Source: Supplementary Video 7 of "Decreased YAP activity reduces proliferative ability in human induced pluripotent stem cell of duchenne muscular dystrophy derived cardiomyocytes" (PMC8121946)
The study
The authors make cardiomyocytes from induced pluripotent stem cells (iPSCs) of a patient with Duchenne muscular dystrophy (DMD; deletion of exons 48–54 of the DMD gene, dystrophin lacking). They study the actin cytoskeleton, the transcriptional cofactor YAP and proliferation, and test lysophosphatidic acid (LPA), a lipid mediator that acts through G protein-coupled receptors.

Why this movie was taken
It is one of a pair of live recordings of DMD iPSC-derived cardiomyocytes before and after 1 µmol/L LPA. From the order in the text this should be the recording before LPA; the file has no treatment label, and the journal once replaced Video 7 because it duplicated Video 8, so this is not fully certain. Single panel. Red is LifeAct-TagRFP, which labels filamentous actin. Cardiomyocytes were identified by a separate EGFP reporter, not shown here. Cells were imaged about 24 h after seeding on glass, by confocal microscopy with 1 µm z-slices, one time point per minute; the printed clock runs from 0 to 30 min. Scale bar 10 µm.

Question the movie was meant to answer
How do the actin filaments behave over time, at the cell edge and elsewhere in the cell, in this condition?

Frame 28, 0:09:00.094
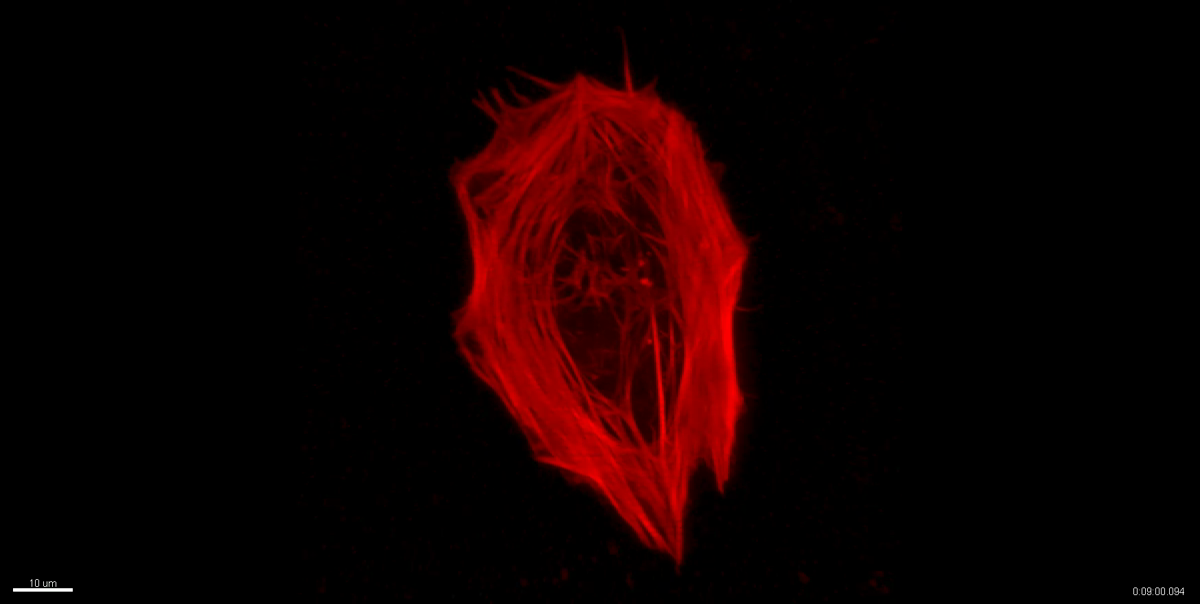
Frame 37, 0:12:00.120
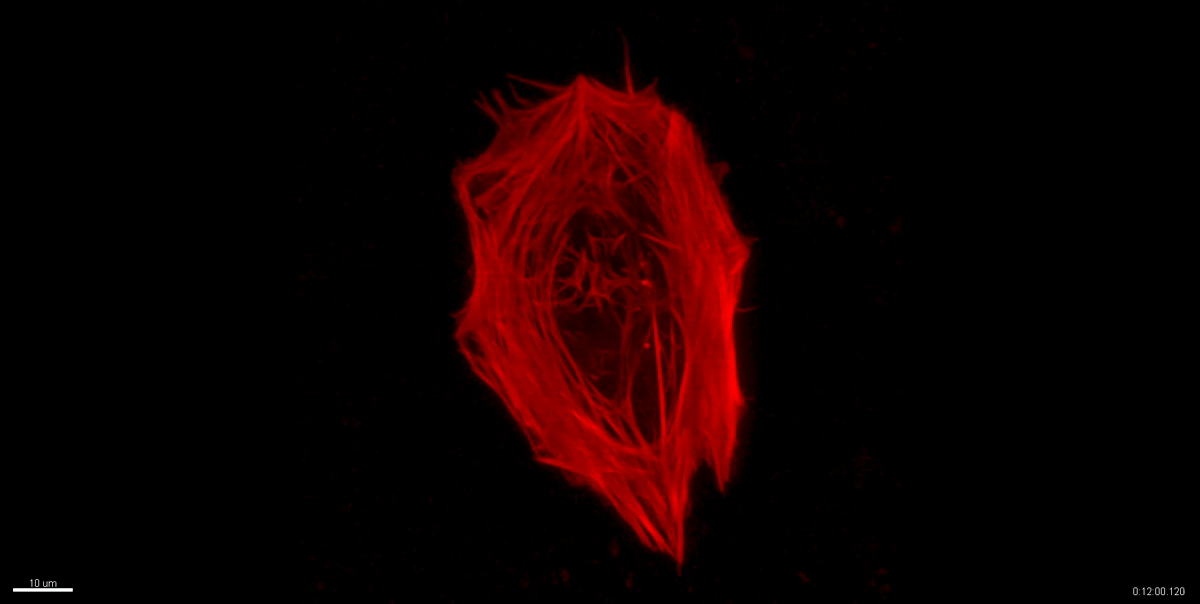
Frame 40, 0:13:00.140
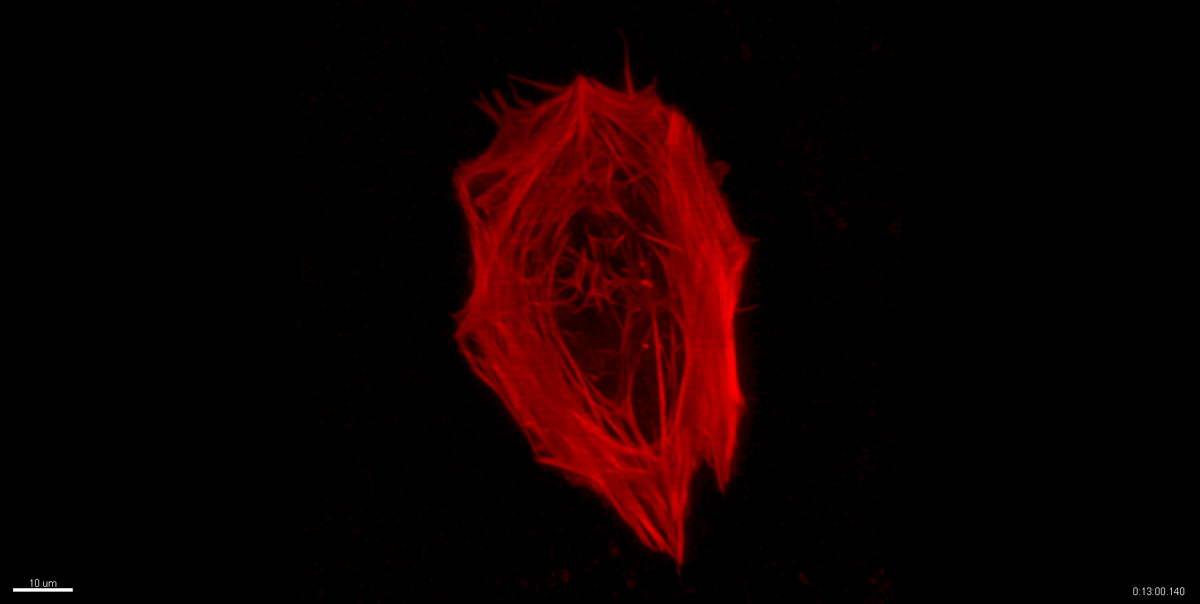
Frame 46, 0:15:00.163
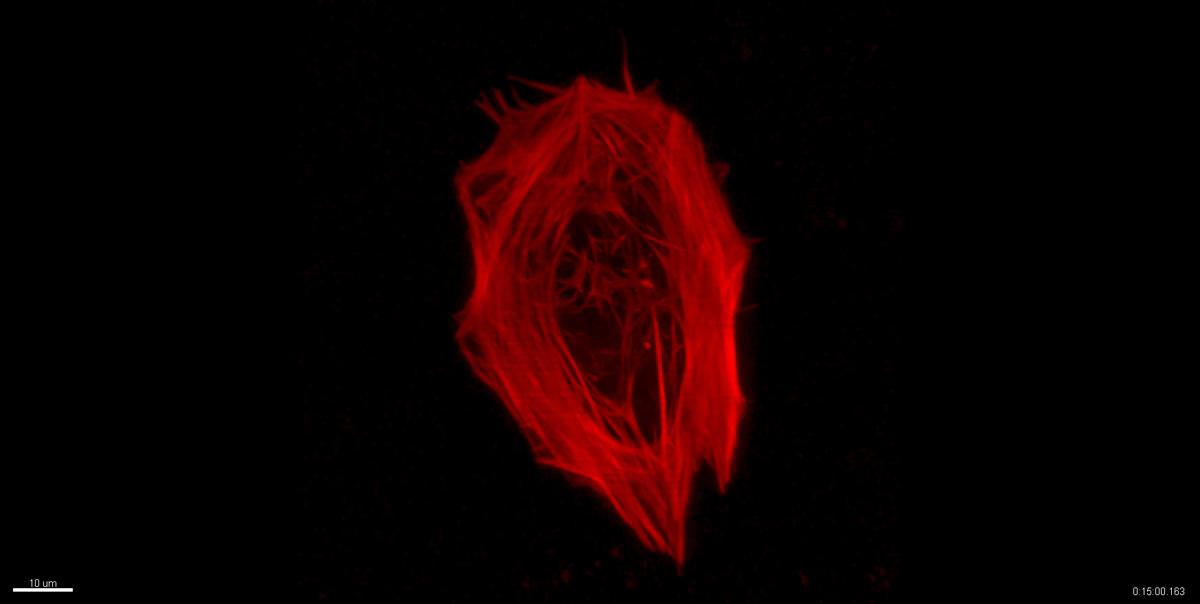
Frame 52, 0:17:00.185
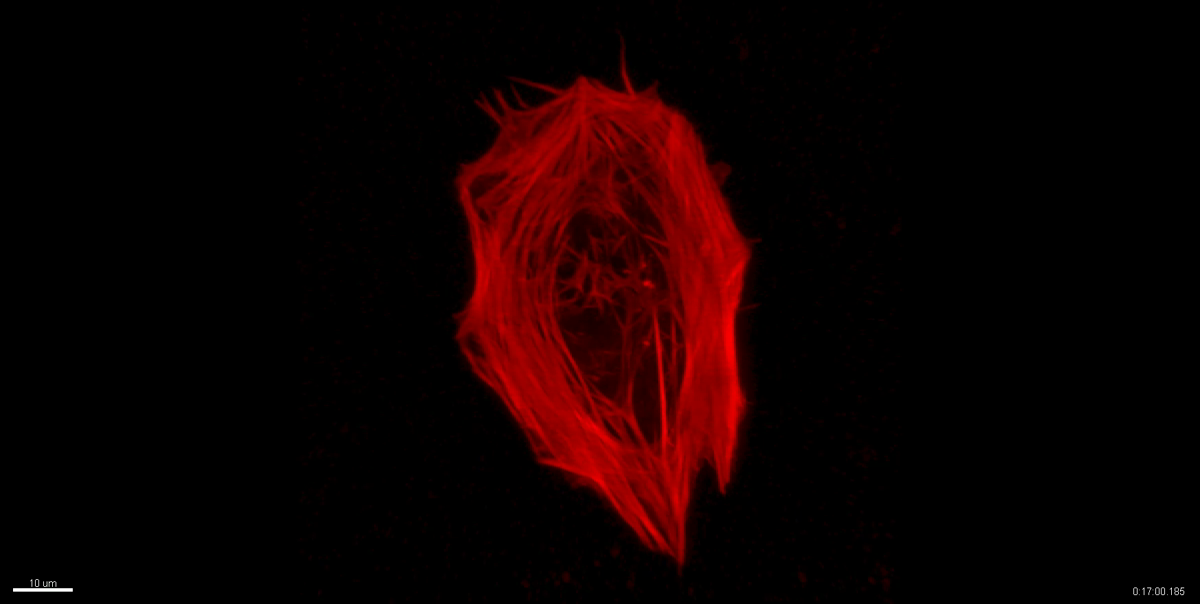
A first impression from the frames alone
Edge spikes lose straightness, buckle and fold onto the margin or a neighbour instead of retracting. The spike beside the apex pivots about a fixed base from about 9-11 min, drops again at 21-23 min, and ends folded along the margin, apparently touching its neighbour and enclosing a small gap. The longest spike is straight at first, leans by 15-17 min, becomes a shallow S at 20 min and is hooked by 28 min, with roughly constant length. A retraction fibre under tension should stay straight and a retracting filopodium should shorten, so these spikes seem to fail by bending. Inference: tip anchorage is lost, then the shaft is compressed, twisted or passively flexed. Filopodia elsewhere are known to bend, buckle and fuse. Whether weak tip anchorage relates to missing dystrophin is untested.

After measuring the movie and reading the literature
One edge spike bends, another swings sideways
On one patient-derived heart muscle cell, one long actin spike bent into an S over half an hour as its lower part shifted sideways, and a second stayed nearly straight and swung down onto its neighbour; why is untested, and a healthy-donor cell also had a bending spike.

Two thin actin spikes at the blunt end of one Duchenne patient-derived cardiomyocyte change shape or direction over half an hour. Fig. 7E shows that the recording precedes LPA. The cause is untested: there is no adhesion or membrane marker, images are one per minute in projection, and I did not measure actin flow beside the spikes.

What is seen holds up, but the two spikes differ. After drift correction, the longest spike is straight for ten minutes (contour/chord 1.001-1.003), bent by 17-20 minutes and S-shaped by 27-29 minutes (1.07-1.08, about 1 µm off its chord). Its lower shaft shifts 1.5-2.3 µm toward the apex, while the outer rows end within about 0.3 µm of their start. Apex and neighbouring spike move little. The spike beside the apex mostly stays straight and swings from about 22° to 2-6°, then meets its neighbour in projection, enclosing a gap. Fusion is not shown.

For 1 of 2 spikes, then, the motion is mainly in the lower shaft, which fits a restrained outer end and sideways transport better than lost tip anchorage. The speed, up to 0.16 µm/min, is of the order of the paper's DMD edge-actin speed, 0.19 µm/min. Several measurements count against certainty: the outer part wanders by about 1 µm and reverses at similar speed; detected length is noisy and may fall by 10%; a pivot about a root hidden in the cortex is possible; twist cannot be resolved. I give this explanation 0.4. In the second spike the distal end moves most, so the first reader's idea remains plausible there.

A dystrophin link has no support. In healthy-control Movie 2, 1 spike also bends, though it shortens as well. One long fibre in control Movie 4 stays straight under the same kind of tracing. Movies 5 and 6 were only viewed. In Movie 8, the same cell after LPA, the spikes are gone at the first frame, so their fate was not filmed. The printed 30-minute frame repeats time zero in 6 of 6 movies compared; comparing first and last frames would wrongly suggest recovery.

The passages, figure and supplement read report actin speed, not spike bending. Bending and buckling of filopodia (PMC8960877), and lateral drift with collision and buckling (PMC7296148), are established. What remains new is a single example in this cell type: real, ordinary and of low interest.

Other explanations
1. Active axial twist producing bends (PMC8960877). For: S-shape; outer end reverses direction at 24-29 min (-0.076 then +0.106 µm/min). Against: steady one-way shift of the lower shaft; rotation is unresolvable at 1 frame/min in projection. 0.22.
2. First reader's version: tip anchorage lost, then shaft flexes. For: second spike swings distally; outer end of the longest spike wanders. Against: in the longest spike the lower shaft moves most. 0.17 for the longest spike; plausible for the second.
3. Focus or projection change, partly out-of-plane bending. Against: bend grows over more than 10 time points while the neighbouring spike is unchanged. 0.1.
4. Passive medium flow. Against: slow, and parts of one shaft move in opposite directions. 0.06.
5. Registration, duplicated frames or compression. Against: lower-shaft shift exceeds early scatter more than 10-fold. 0.01.
6. Dystrophin-specific weak anchorage. Against: bending spike in 1 healthy control cell. No positive test; 0.02 (remaining 0.02 unassigned).

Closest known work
Nearest: PMC8960877 (opened, passages): LifeAct filopodia in many cell types sweep, bend, buckle and coil over minutes, attributed to axial twist. Same phenomenon. PMC7296148 (opened, passages): fibroblast filopodial bundles drift laterally with retrograde flow, collide, fuse and buckle; nearest mechanism, but mainly within the lamellipodium. PMC2910478 (opened, passages): lateral filopodia; cites bundle collision and fusion, and anchorage by focal complexes. PMC3369929 (opened, passages): filopodia pivot at their base in infected dendritic cells, far faster. PMC3605414, PMC6689027 (openings only): filopodial stability; myosin-IIA-dependent adhesion. Left as new: only the cell type (iPSC-derived cardiomyocytes) and one descriptive example in which the lower shaft shifts more than the outer end. No paper on filopodial bending in DMD cardiomyocytes appeared in two directed searches, which is not proof of absence.

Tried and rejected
Registration or stage drift as cause. Duplicate final frame as genuine straightening: rejected, export loop in 6 of 6 movies. First drift script returned nothing, rerun as a check. Automatic trace of the second spike after 26 min runs onto its neighbour, so it is not used for shape. Right-margin debris not relied on. My earlier statement that the base itself slides was narrowed to the lower shaft, because a hidden root inside the cortex could act as a pivot; the earlier probability of 0.6 was cut to 0.4.

